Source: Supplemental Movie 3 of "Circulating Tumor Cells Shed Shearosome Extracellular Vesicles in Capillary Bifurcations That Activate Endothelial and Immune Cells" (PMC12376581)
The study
The authors build microfluidic models of human capillary bifurcations, push circulating tumour cells and other cells through them at physiological pressures (10-30 cm H2O for constricted devices), and film how the cells behave during transit.

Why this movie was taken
It is one of the live-imaging examples in different cell types. The cell is a CDX19 cell, from a xenograft grown in mice from circulating tumour cells of a patient with small cell lung cancer. No drug treatment is mentioned. The device is bifurcation variant UNA_5/9 (unequal daughter channels, narrow, asymmetric; 5/9 appears to give the daughter channel sizes in µm); constricted devices are 7 µm high. Green is CMFDA cell tracker, which labels cytoplasm; no nuclear stain is listed for this movie. Single panel, fluorescence only: the channel walls are not visible. Frame interval, exact pressure, flow direction and scale are not given.

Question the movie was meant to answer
How does a patient-derived tumour cell behave, in shape, position and cytoplasmic signal, while it is in a capillary-sized bifurcation?

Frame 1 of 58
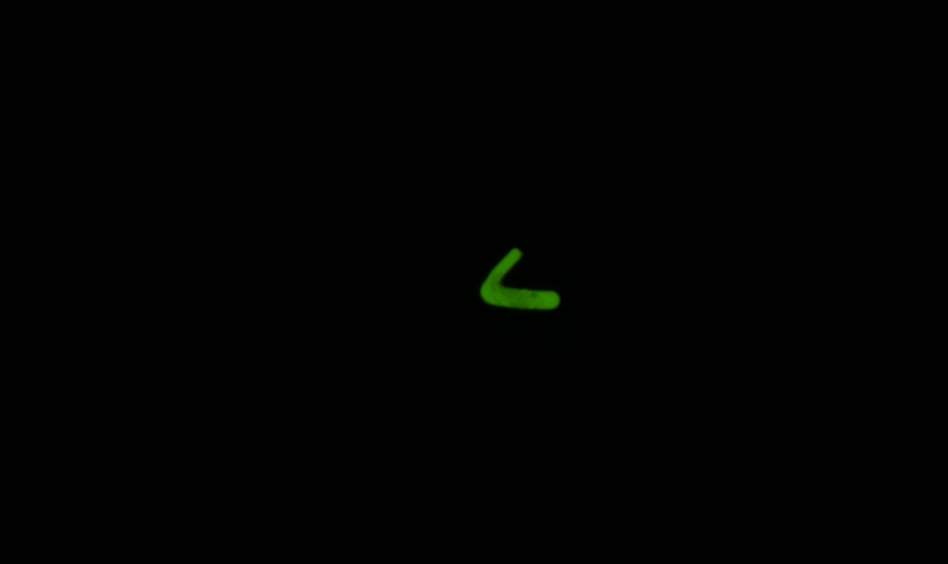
A circulating tumour cell is larger than a capillary, so to pass it has to give up its spherical shape. Its cortex (actomyosin under the membrane) and its nucleus, usually the stiffest part, resist while the pressure difference pushes it forward. A bifurcation adds a further problem: the cell can enter both daughters at once and hang on the dividing wall until one arm wins, or it is held there, or it breaks. Unequal daughters test how channel size biases that outcome.

This CDX19 cell is already strongly deformed, drawn into two arms that meet at a rounded bend. One arm is roughly two-thirds as wide as the other, so they probably occupy the 5 and 9 µm daughters, with the bend at the junction and its inner corner against the dividing wall. The walls are invisible, so this is inferred. Most of the cell volume lies in the wide arm. Both ends are smooth, blunt caps, as expected of a body moulded by its channel rather than crawling with protrusions. CMFDA fills both arms continuously, so the cytoplasm appears connected and the membrane is retaining dye. The dimmer stretch in the wide arm may be the nucleus, but nothing labels it. Flow direction and motion cannot be judged yet.

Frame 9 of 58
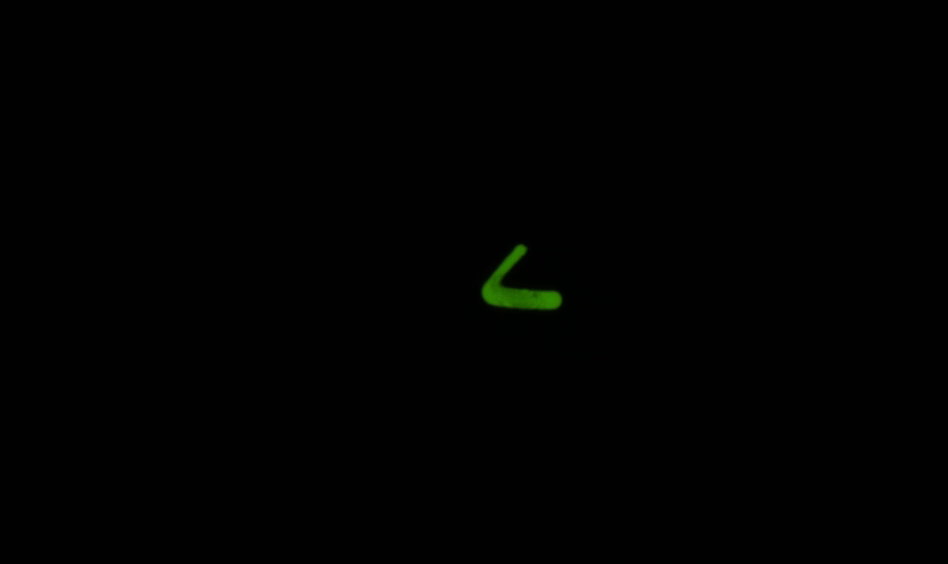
The cell is straddling the junction and being pushed into both daughters at once. Both caps move away from the bend while the bend's outer edge draws in toward the dividing wall, so the bend is the rear, facing the parent channel, and flow most likely runs into both arms.

The narrow arm's tip advances gradually, roughly three times as far as the wide cap, but its shaft thins as it lengthens. That suggests the arm is being stretched, with little net cytoplasm fed into it, so a faster tip does not mean this daughter is winning. The thinning is mainly on the outer side, while the inner side still follows the dividing wall. The shaft is now slimmer than its own tip, so my earlier idea that the channel alone moulds this arm needs qualifying: tension along the cell, resisted by cortex and membrane, probably shapes it too.

The small dark spot in the wide arm shifts forward about as much as its cap, so that contents are advancing with it. CMFDA remains continuous through the bend, with no sign of breakage.

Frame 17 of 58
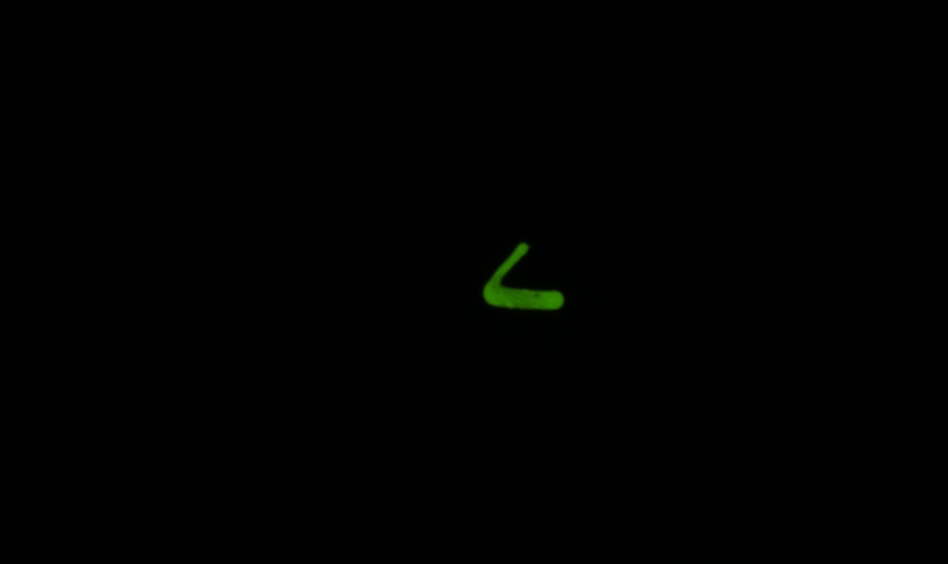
The cell is still advancing into both daughters, but the contest is shifting: the wide cap now moves nearly as far as the narrow arm's tip, whereas earlier the tip led clearly. The rear draws in at the bend, and the dark spot travels with the wide cap, so the wide arm's contents slide forward together, probably fed by cytoplasm leaving the bend. The inner corner stays put against the dividing wall.

The narrow arm keeps thinning, most strongly midway along its shaft, while its tip stays rounded and broader. Its CMFDA content now falls by about 3% even as it lengthens, so it is being stretched and is no longer filling; all the net gain goes to the wide daughter. A cortex under tension around a slender neck resists inflow and may squeeze cytoplasm back. The neck could later let the arm retract or break, but CMFDA remains continuous through it.

A faint, tiny spur persists at the narrow tip's inner side, perhaps a small membrane protrusion or wall contact; its origin is unclear.

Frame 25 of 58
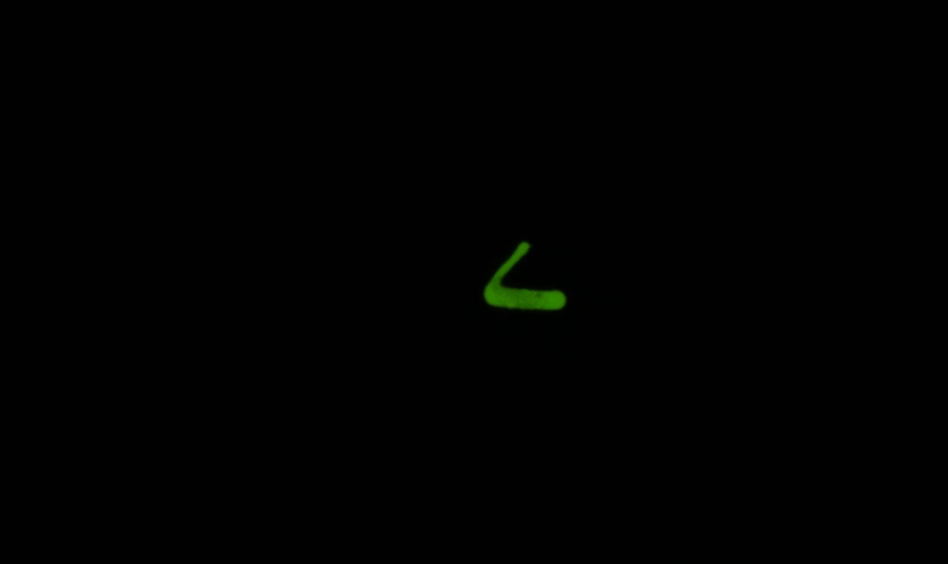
The cell keeps creeping into both daughters, and the wide one is now clearly taking more of it. The cap has edged ahead of the narrow tip, and because the wide arm also has the larger cross-section, each step there holds more cell. The narrow arm's shaft slims again behind its rounded tip, and its CMFDA content drops by about 4% although the tip still advances, so it is lengthening by stretching while losing cytoplasm.

The rear continues to withdraw from the parent channel and probably supplies most of the wide arm's growth, with a smaller part coming from the narrow arm. The dark spot keeps pace with the wide cap. The inner corner does not move, so the dividing wall still holds the cell. This slow, steady advance without jumps fits viscous yielding of cortex and cytoplasm under sustained pressure, although active cortical remodelling could contribute.

The spur shifts along with the narrow tip, which favours a bit of attached membrane over a fixed wall contact. CMFDA stays continuous through the neck, so neither retraction nor breakage has begun.

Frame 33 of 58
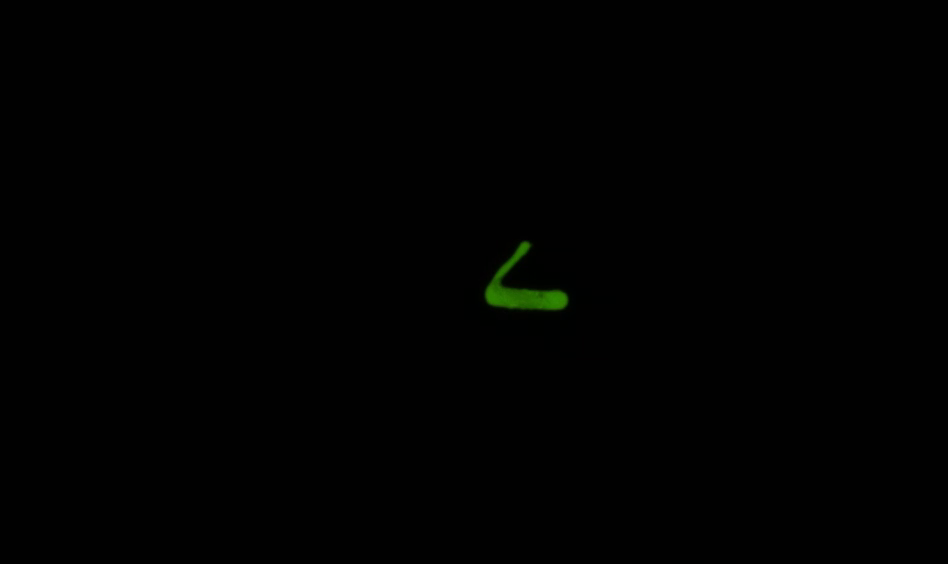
The cell is turning further toward the wide daughter, although it still holds on in both. The wide cap now advances about twice as far as the narrow tip, so the narrow arm's extension is slowing, and the dark spot travels with the cap. The rear draws in by less than half the cap's advance while the inner corner stays on the dividing wall. The wide arm's gain therefore probably comes from two sources: cytoplasm leaving the parent side, and a smaller contribution from the narrow arm, whose CMFDA content falls by a further 6%.

The narrow arm is also thinning unevenly. Its outer edge has become concave partway along the shaft, leaving a shallow waist between the rounded tip and a slightly fuller stretch nearer the bend. Stretching now seems to concentrate there, perhaps because cortical tension squeezes hardest where the arm is slimmest, or because the cortex is locally weaker. In other cells, such necks can lead to pinching, but local wall contact could also shape this one. CMFDA still runs through the waist, so the arm remains connected.

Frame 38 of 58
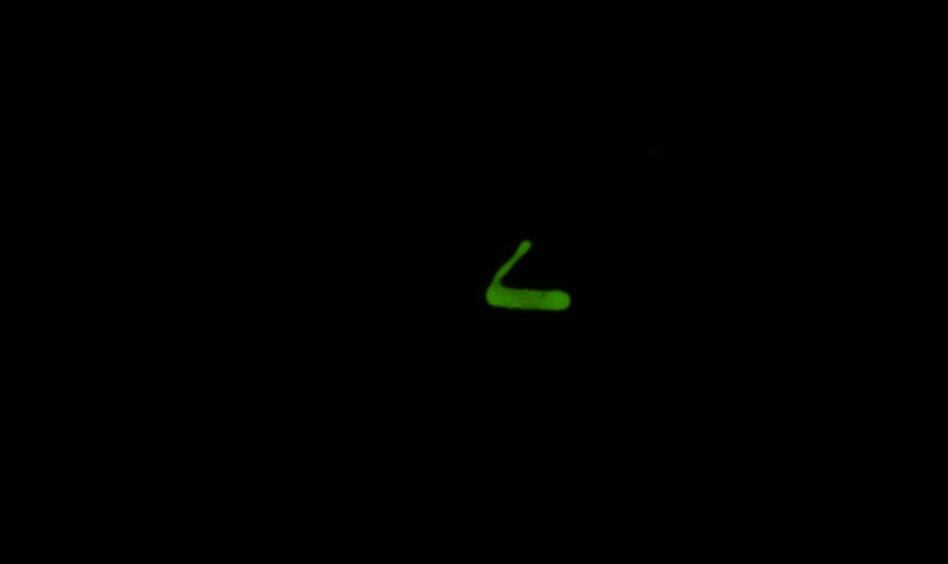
The narrow arm has reached its limit: its tip stalls over most of this interval, then lurches forward in the last frame as the waist behind it suddenly narrows. That single step is about as large as the tip's whole advance in the previous eight frames. A neck that gives way faster than before, while the tip springs ahead, suggests that the cortex there is yielding and can no longer hold the bulb-like tip against the forward push. This is probably necking close to failure, with tension concentrated where the arm is slimmest.

Meanwhile the wide cap advances steadily, slightly faster than before, and the dark spot keeps pace. The rear moves in by only about half the cap's advance or less, so cytoplasm from the parent side does not supply all of this growth. The narrow arm loses about 7% of its CMFDA over the same frames, which can account for much of the rest.

The waist leaves a rounder tip beyond it and a fuller stretch toward the bend, and a dimmer CMFDA signal there fits a thinner neck. The signal is still continuous, so the arm has not separated. The inner corner stays against the dividing wall.

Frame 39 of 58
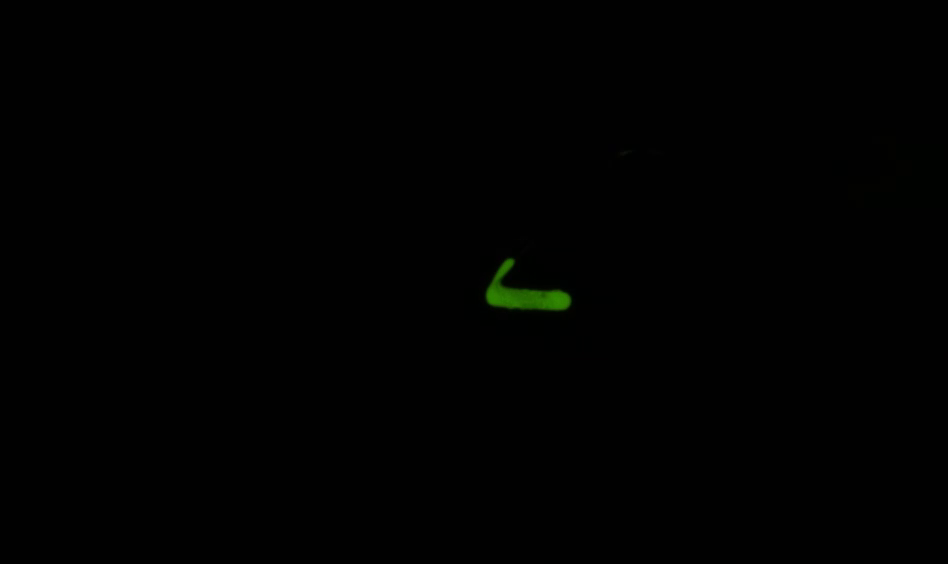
The cell has most likely broken at the waist, shedding the end of its narrow arm. Within one frame, just after the waist gave way sharply, the bulb-like tip is gone and the arm ends in a smooth, rounded stump near where the waist was. The cell's total CMFDA signal drops by about 7% in the same step. A rapid retraction could also shorten the arm, but it would keep that signal and swell the rest of the cell; the stump fills out only slightly, and the wide arm and bend barely change.

A faint streak now appears far ahead, on the line of the narrow arm. It is probably the freed fragment, or part of it, smeared by fast flow once that daughter was unplugged. It carries only a few per cent of the lost signal, so motion blur and compression may hide the rest, and dye loss from the fragment cannot be excluded.

The thinning cortex probably kept narrowing under tension until the neck pinched off; the stump then recoiled into a blunt cap. CMFDA stays bright in the stump and body, so the membrane apparently sealed without major leakage. The larger part of the cell remains held on the dividing wall.

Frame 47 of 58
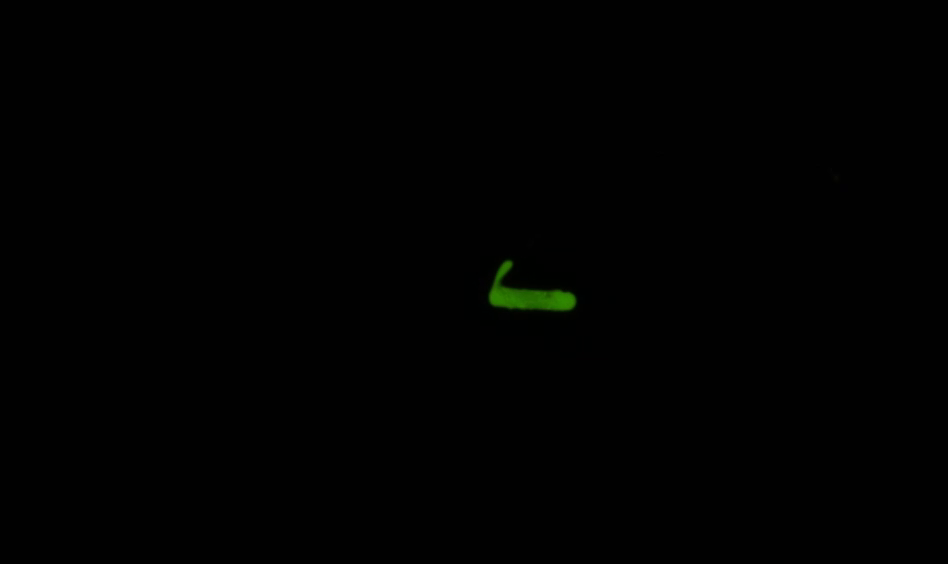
The broken cell is now committing to the wide daughter and slowly pulling its stump back. The wide cap and the dark spot advance together, and the rear follows by somewhat over half as much. The stump's tip, on the side that had been advancing, creeps back toward the bend. With the bulb gone, less drag probably pulls this arm forward, so cortical tension and the advancing body can draw it in. The cell's total CMFDA holds steady after the one-step loss, so the wound is not leaking measurably.

The stump shortens only a little, and its base beside the bend is the slimmest part. This new neck may limit how fast cytoplasm returns to the body, and is a possible second site of breakage, but CMFDA still runs through it. The dividing wall still holds the cell.

Small bumps along the wide arm's edges stay in place as the contents slide past, so they are probably imprints of the channel wall, meaning the cell fills this daughter.

Far downstream, a very faint speck appears in frame 44 and then drifts slowly. It lies well beyond the earlier streak and is probably part of the shed piece, slowing where the channel opens out, but it carries only about 2% of the lost signal and its identity stays uncertain.

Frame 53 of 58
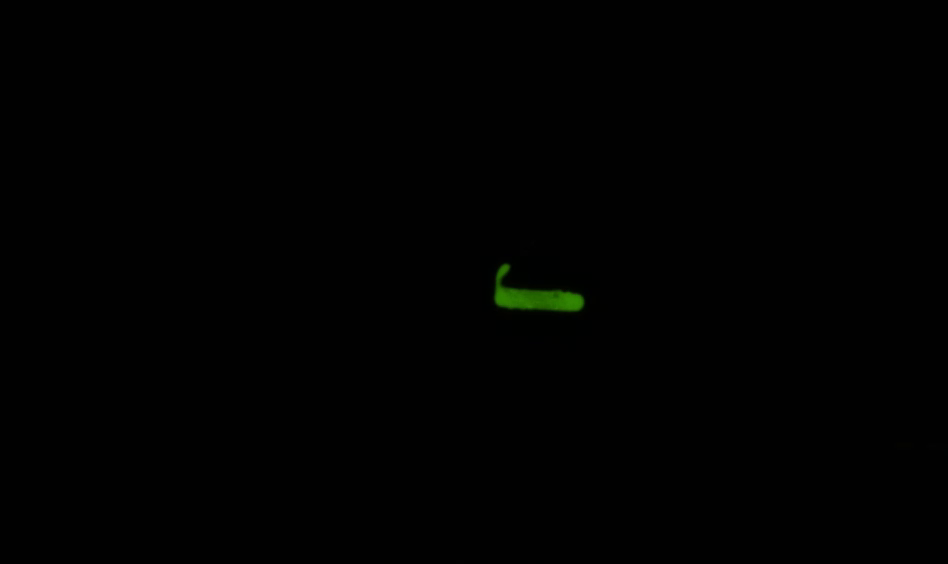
The cell is sliding into the wide daughter faster now, dragging its stump back around the dividing wall. The cap's steps lengthen toward the end of the interval, and the rear and the stump tip speed up with it. The dark spot keeps pace with the cap, so the contents move as one column. Pressure probably drives this while resistance falls: less cell remains hooked in the narrow daughter to oppose it.

The stump shortens, and its base thins and swings upright, so the arm now hooks around the inner corner. This looks like a tether being reeled in by the advancing body, though cortical contraction could help. Its loss of volume suggests cytoplasm is draining back into the body. The rear still covers only about 70% of the cap's distance, so the wide arm keeps lengthening.

New bumps appear along the edge as the cap advances, while older ones stay put, supporting wall imprints. CMFDA remains continuous through the thin base: no second break so far, and the cell is not yet free.

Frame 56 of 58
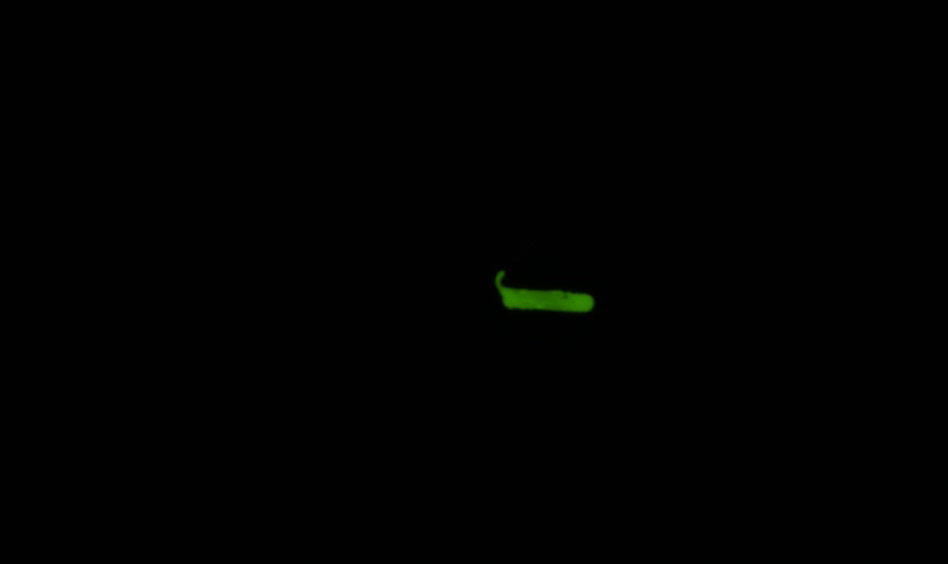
The cell is breaking out of its stalemate at the junction: each step into the wide daughter is longer than the last, and the cap, rear and stump tip all accelerate together, the cap's step more than doubling over the interval. This runaway fits falling resistance under steady pressure, because every bit of stump withdrawn leaves less cell hooked over the dividing wall.

The rear now covers about 85% of the cap's distance, up from about 70%, so the cell is moving more as a whole plug and elongating less. The rear face has slanted, leaving the stump as a thin, curved tail that trails from the inner rear corner and still bends around the dividing wall. It shortens and slims as it is drawn in, with its cytoplasm probably draining into the body.

The neck I flagged as a possible second break has held: CMFDA runs unbroken to the tip. The wall bumps stay fixed while the dark spot slides past them. The tail is not yet free.

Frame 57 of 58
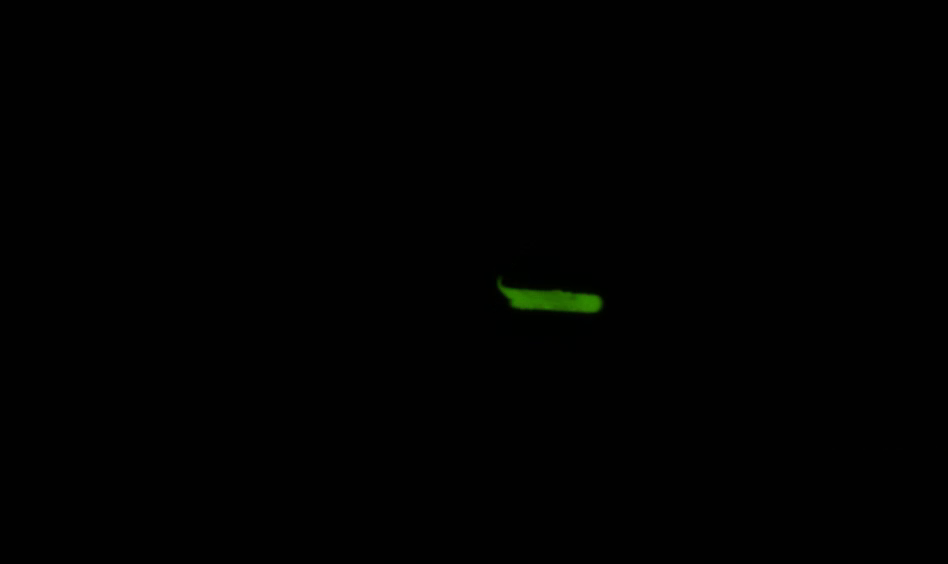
The cell is nearly free of the junction, and in this single frame it slides a long step down the wide daughter while its tail is pulled around the dividing wall. The rear again covers roughly 85% of the cap's distance and the dark spot follows closely, so the body is moving mostly as one plug while still lengthening slightly.

The rear has become a steep taper that funnels into the tail, as expected if the advancing body pulls on the one point still hooked over the wall. The tail is shorter, much slimmer and dimmer, and its once-rounded tip now fades out. Most of its cytoplasm has probably drained into the body, leaving little CMFDA in a thin sleeve of membrane and cortex, though blur from fast motion could add to the fading. No separate fragment appears, and CMFDA still joins tail to body, which favours withdrawal over a second break. The wall bumps remain in place.

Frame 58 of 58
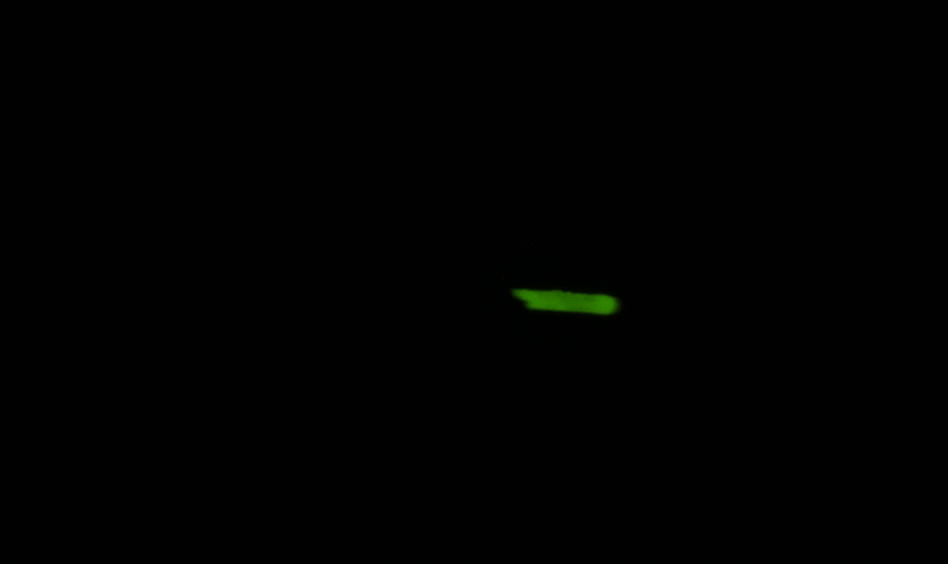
The cell has come free of the junction and now travels down the wide daughter as a single plug. The tail no longer hooks over the dividing wall: its remnant has been drawn into a short, tapered point at the inner rear, already past where the wall's corner was. The cap and the main rear shoulder advance by about the same distance, so elongation has essentially stopped, as expected once nothing holds the back. The dark spot moves with them, smeared by the fast motion, and the wall bumps stay fixed.

The rear is still slanted rather than rounded, so cortex and cytoplasm probably recover their shape more slowly than the cell moves. No separate fragment appears, which favours withdrawal, although loss of a very thin, dim tip cannot be excluded.

The cell thus passes into the larger daughter after probably losing one piece of its narrow arm. Its retained CMFDA suggests the membrane is largely intact, but does not show long-term survival.

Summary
A tumour cell wider than a capillary must deform to pass a bifurcation, where pressure can push it into both daughters while the dividing wall holds its middle. Cortex, membrane and probably the nucleus resist. No frame interval is given, so times are frame numbers.

From frame 1 to 38 this CDX19 cell straddled the junction. The wide arm grew steadily as the rear left the parent side. The narrow arm lengthened by stretching, lost CMFDA from about frame 9 onward and formed a waist; its tip stalled in frames 33–37, then lurched forward in frame 38 as the waist gave way. Between frames 38 and 39 the bulb beyond the waist vanished, about 7% of the cell's CMFDA signal went with it, and a rounded stump remained, most likely because the neck pinched off. The stump slowly retracted (frames 39–53) as the body advanced. Withdrawal then sped up sharply, as expected if resistance falls as less cell hooks over the wall. By frame 58 the body was free and moving down the wide daughter as one plug.

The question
The movie answers this well for shape and position: the cell enters both daughters and hangs on the dividing wall (frames 1–38), abruptly loses the end of its narrow arm (38–39), and withdraws its stump into the wide daughter (39–58). The CMFDA signal drops once and then stays within about 1%, which argues for a lost piece and against retraction or leakage from the body. The paper's legend for this movie likewise describes one large extracellular vesicle shed. The piece itself is poorly recorded: a faint streak in line with the narrow arm in frame 39 and a speck drifting far downstream in frames 44–50 fit its route, but each holds only a few per cent of the lost signal. Whether the piece stays sealed is therefore unknown. Channel walls, flow and nucleus are unseen, and one cell cannot show how often this happens or whether the cell survives. In related devices, shedding of such vesicles was frequent in tumour cell clusters, and single cells preferred the larger daughter (PMC13197843).

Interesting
1. The arm appears to break partway along its shaft, not at the dividing wall, and the lurch just before suggests a neck yielding under tension. Local cortical weakness could set the site; wall cutting seems less likely. Confidence is moderate. Image F-actin and myosin at higher speed, and inhibit myosin with blebbistatin to see whether the neck's site or timing changes.

2. A dim stretch stays in the wide arm throughout and could be the nucleus, but a thinner region or excluded organelles would also look dim. In the paper's companion movie of a breast cancer cell with stained DNA, the nucleus stays with the main body and the shed piece shows no nuclear stain. If the same holds here, nuclear position may bias daughter choice and the lost piece would be a nucleus-free cytoplast; in mouse lung, tumour microparticles are rapidly ingested by myeloid cells (Headley et al., 2016, as cited in PMC8849286). Confidence is low for the dim stretch. Add a DNA stain and collect fragments downstream.

3. The first neck apparently broke, whereas the later one at the stump's base survived until withdrawal. Through frame 53 that second neck stayed about a third wider than the first was just before it broke. Losing the bulb may have relieved tension, or the second neck may have had too little time to fail. Confidence is low to moderate. Hold or reverse pressure at each stage, with a membrane-tension probe.

